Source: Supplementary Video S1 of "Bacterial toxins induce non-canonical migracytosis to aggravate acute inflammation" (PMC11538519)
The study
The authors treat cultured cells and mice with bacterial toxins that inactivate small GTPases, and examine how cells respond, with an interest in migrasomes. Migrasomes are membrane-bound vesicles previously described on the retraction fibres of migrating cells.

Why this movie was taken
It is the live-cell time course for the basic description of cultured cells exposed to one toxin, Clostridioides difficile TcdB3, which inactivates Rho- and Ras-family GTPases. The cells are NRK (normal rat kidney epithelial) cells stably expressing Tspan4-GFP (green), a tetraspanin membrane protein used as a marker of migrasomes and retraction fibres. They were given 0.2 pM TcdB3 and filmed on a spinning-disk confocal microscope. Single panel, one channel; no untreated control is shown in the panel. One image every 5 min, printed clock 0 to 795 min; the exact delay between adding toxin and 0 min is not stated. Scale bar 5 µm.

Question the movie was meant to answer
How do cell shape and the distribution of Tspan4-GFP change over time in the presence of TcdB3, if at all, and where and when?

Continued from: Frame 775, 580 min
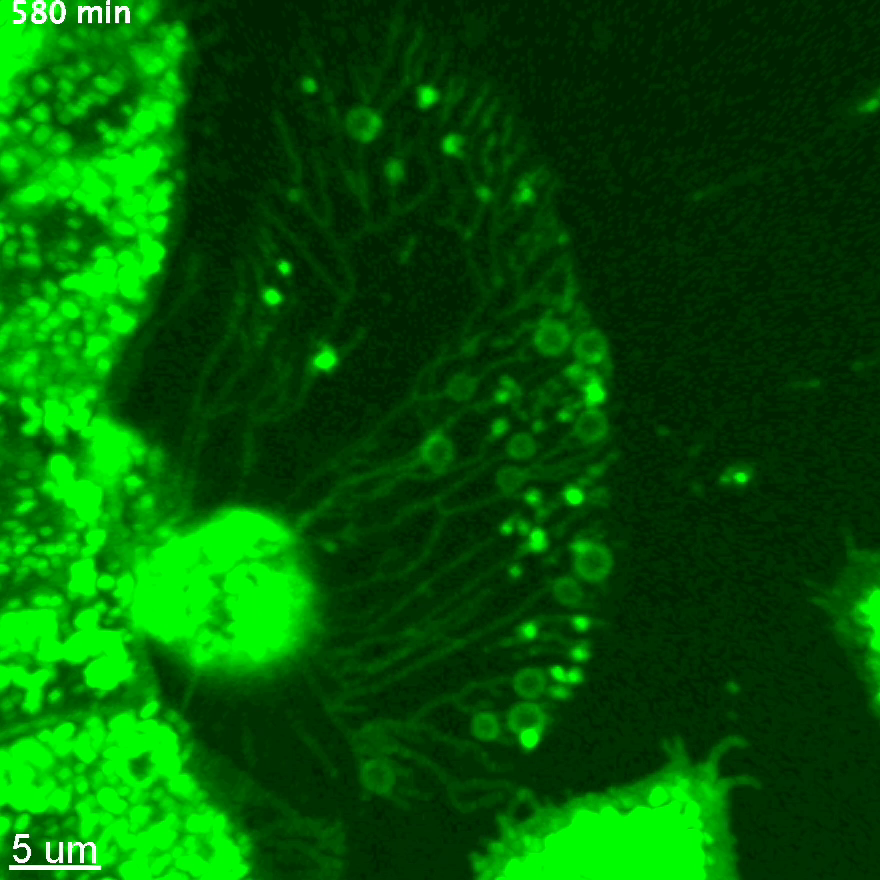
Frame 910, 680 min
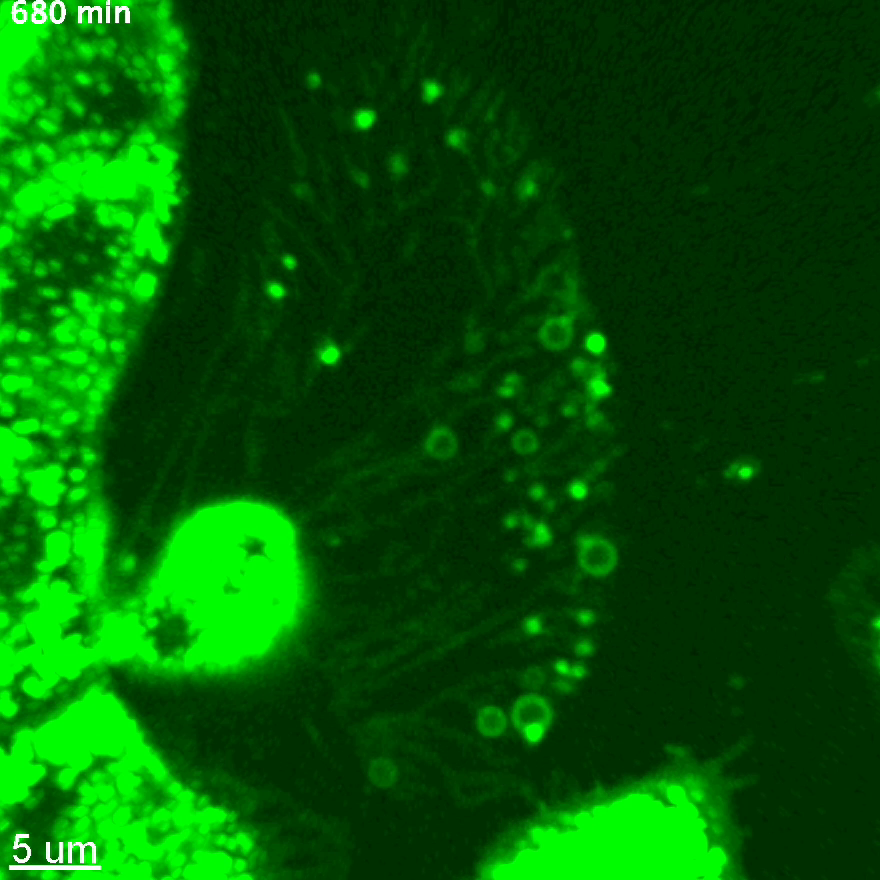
The central cell now loses much of its side contact with its neighbours and hangs on by a neck. Its free side hardly moves. From about 615 min the upper neighbour's bulge draws back to a straighter edge, opening a cleft that leaves a stalk a few micrometres wide by 680 min. The body becomes pear-shaped, so the near-sphere at 580 min was not a stable end state. Probably cell–cell adhesions outlast substrate adhesions and fail as both cells contract. Dark hollows near the neck could be nucleus or vacuoles.

Vesicle loss now outweighs growth. The large hollow vesicle at the far end of the fan compacts in one 5-min step, between 585 and 590 min, and one on the margin by 630 min, while several others fade without an obvious bright stage, perhaps by rupture or leakage. At least six stay hollow. Fibres dim too, but sharp vesicle rims suggest that focus or bleaching contributes. The neighbour beyond the bare substrate retracts, leaving only a faint outline by 630 min.

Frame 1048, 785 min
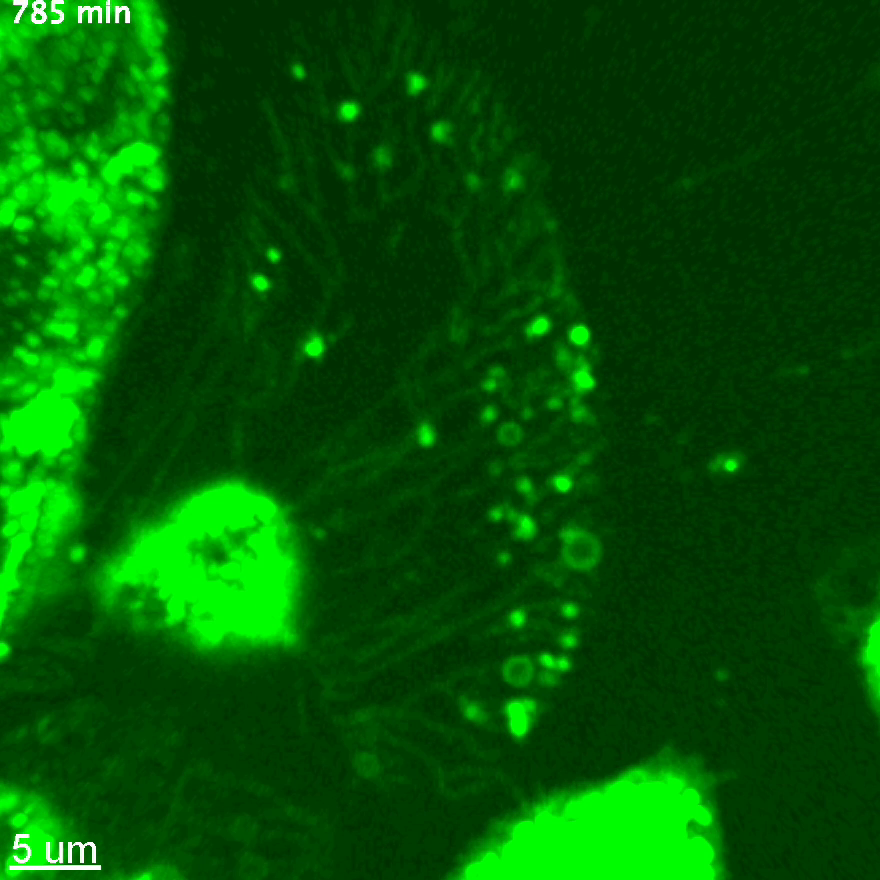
The central cell now loses its last broad attachment to its neighbours. The neck thins from about 695 min and by 730 min is a faint taper; by 785 min no clear bridge remains in this plane. The neighbours do much of the separating: the lower one recedes 7 µm or more, fastest between about 715 and 750 min, exposing faint fibres and webbing, while the upper one also draws back. Cell–cell adhesion has probably yielded to contraction on both sides. The freed body does not become a sphere but gains an angular lower corner, perhaps held by surviving fibres.

Vesicle collapse continues vesicle by vesicle. One hollow marginal vesicle compacts by 730 min, the inner one by 735 min, and the large lower one only between 780 and 785 min. A smaller vesicle beside it brightens on one side from about 740 min and has lost its ring by 765 min. The largest outer vesicle stays hollow, and an older ring in the lower group that had dimmed looks sharp again, more likely through refocusing than new growth. The old fan's fibres are visible again, which likewise makes focus, rather than bleaching or fibre loss, the main reason for their earlier dimming.

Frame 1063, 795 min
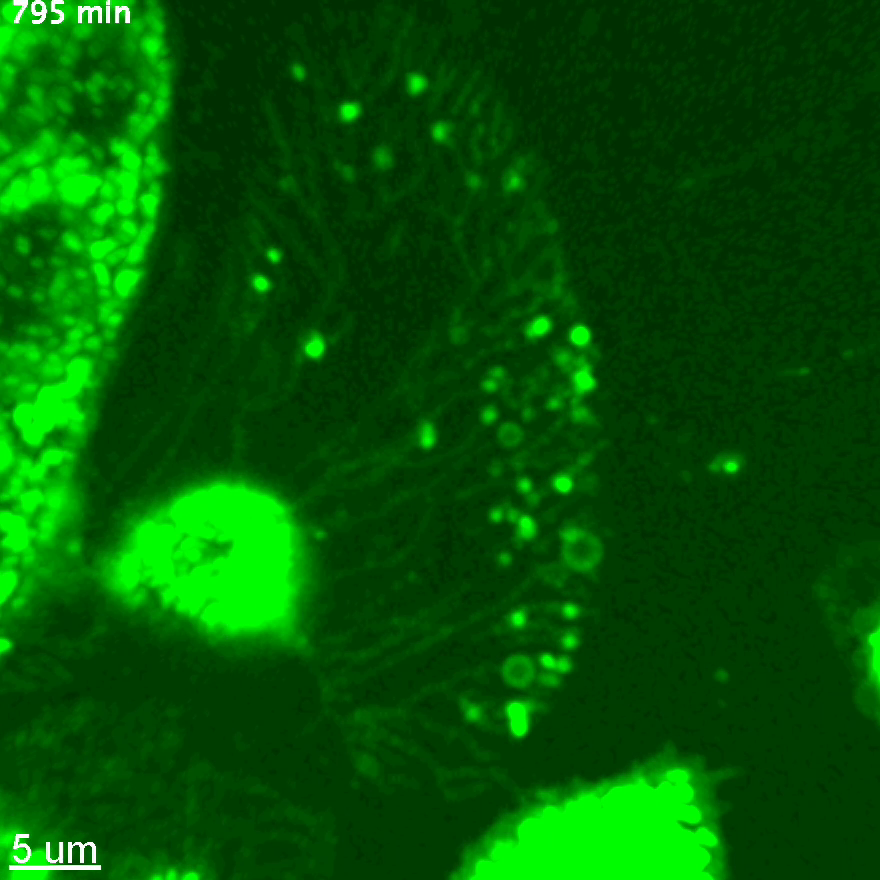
The central cell ends the movie detached from its neighbours in this plane, but still held to the substrate by old fibres. Its underside lifts by just under 1 µm, while the lower corner stays drawn out toward the lower fibre field, with a small bright knob at its tip at 790 min that is less distinct by 795 min. This supports the idea that surviving fibres hold the corner against cortical tension.

The vesicle array barely changes over these 10 min. The largest outer vesicle and two smaller ones stay hollow among compact ones, and the vesicle that had just compacted in the lower group does not reopen, so collapse is staggered rather than collective and, at least over this time, lasting.

In the upper neighbour, Tspan4 compartments rearrange behind an almost stationary edge, so internal trafficking probably continues, although focus may contribute. Small rounded bulges on the far, rounded neighbour may be blebs.

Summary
NRK cells keep spread by balancing Rho-family-driven protrusion, contractility and adhesion. Here the central cell lost that balance and collapsed from about 36 µm long at 0 min to a near-sphere about 10 µm across by 580 min. One stretch of its edge first advanced about 4 µm over 35–40 min; retraction then began at that end after 45–50 min, took in the free margin by 175–220 min, and reached the last wedged corner at 525–555 min. Adhesions probably failed one by one, while surviving ones held membrane behind as Tspan4-positive retraction fibres. Migrasome-like vesicles swelled on these fibres, first in the fan (110–135 min), then along the former margin (from about 210 min; roughly 18 by 270 min). Some still grew at 475–560 min, but vesicles increasingly turned compact and bright or faded. Most neighbours retracted later, though one below stayed largely spread; by 795 min the central cell had no visible bridge to them, though fibres still tethered it. Most Tspan4-GFP stayed in intracellular compartments.

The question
Cell shape changes profoundly, and Tspan4-GFP appears at new sites. The cell is spread at 0 min, wedge-shaped at 175 min, narrow at 270 min and rounded at 580 min. Tspan4-GFP marks fibres left on its former footprint, then hollow vesicles in the fan (135–175 min) and along the old margin (220–270 min); by 795 min most are compact spots. The movie answers the descriptive question clearly for this cell, and partly for its neighbours. It does not show that TcdB3 is the cause or which GTPase matters, because there is no untreated control and the start of exposure is unknown. Vesicle identity rests on shape, position and Tspan4. Display saturation prevents measuring transfer from intracellular pools.

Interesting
1. Hollow vesicles become compact and bright one at a time, often within one 5-min step, while adjacent ones stay hollow (first at 165–170 min, last at 780–785 min). Tspan4-GFP in the vesicle's footprint does not fall, so they probably lose volume while keeping membrane. One collapsed before the fibre beside it broke (570–575 min), so a broken fibre is not required. I am confident of the change, but not of its cause. Z-stacks with a lumenal fluid marker and a membrane-impermeant dye would separate leakage from tilting or focus.

2. Swellings favour distal fibre membrane, appear 10–20 min after the margin retracts, and also form on fibres with no visible link to the body (370 min). In migrating NRK cells, too, migrasomes begin as local fibre swellings that Tspan4 then enters and stabilises (PMC9950420). Local membrane and tension may suffice. Confidence is moderate, since thin links could be missed. Severing fibres by laser and photobleaching Tspan4-GFP would test continuing supply.

3. The cell contracts strongly, and free edges yield before cell contacts. This fits the variant: the toxin of strain 1470, which defines TcdB3 (PMC7842947), inactivates Rac but not RhoA, and rounds cells by dismantling focal adhesions without lowering F-actin (PMC3564072). Rho-driven myosin tension may therefore pull on failing adhesions, with junctions delaying release. The order is clear in this cell; the mechanism is a guess. RhoA and Rac activity sensors, myosin inhibition and isolated cells would test it.

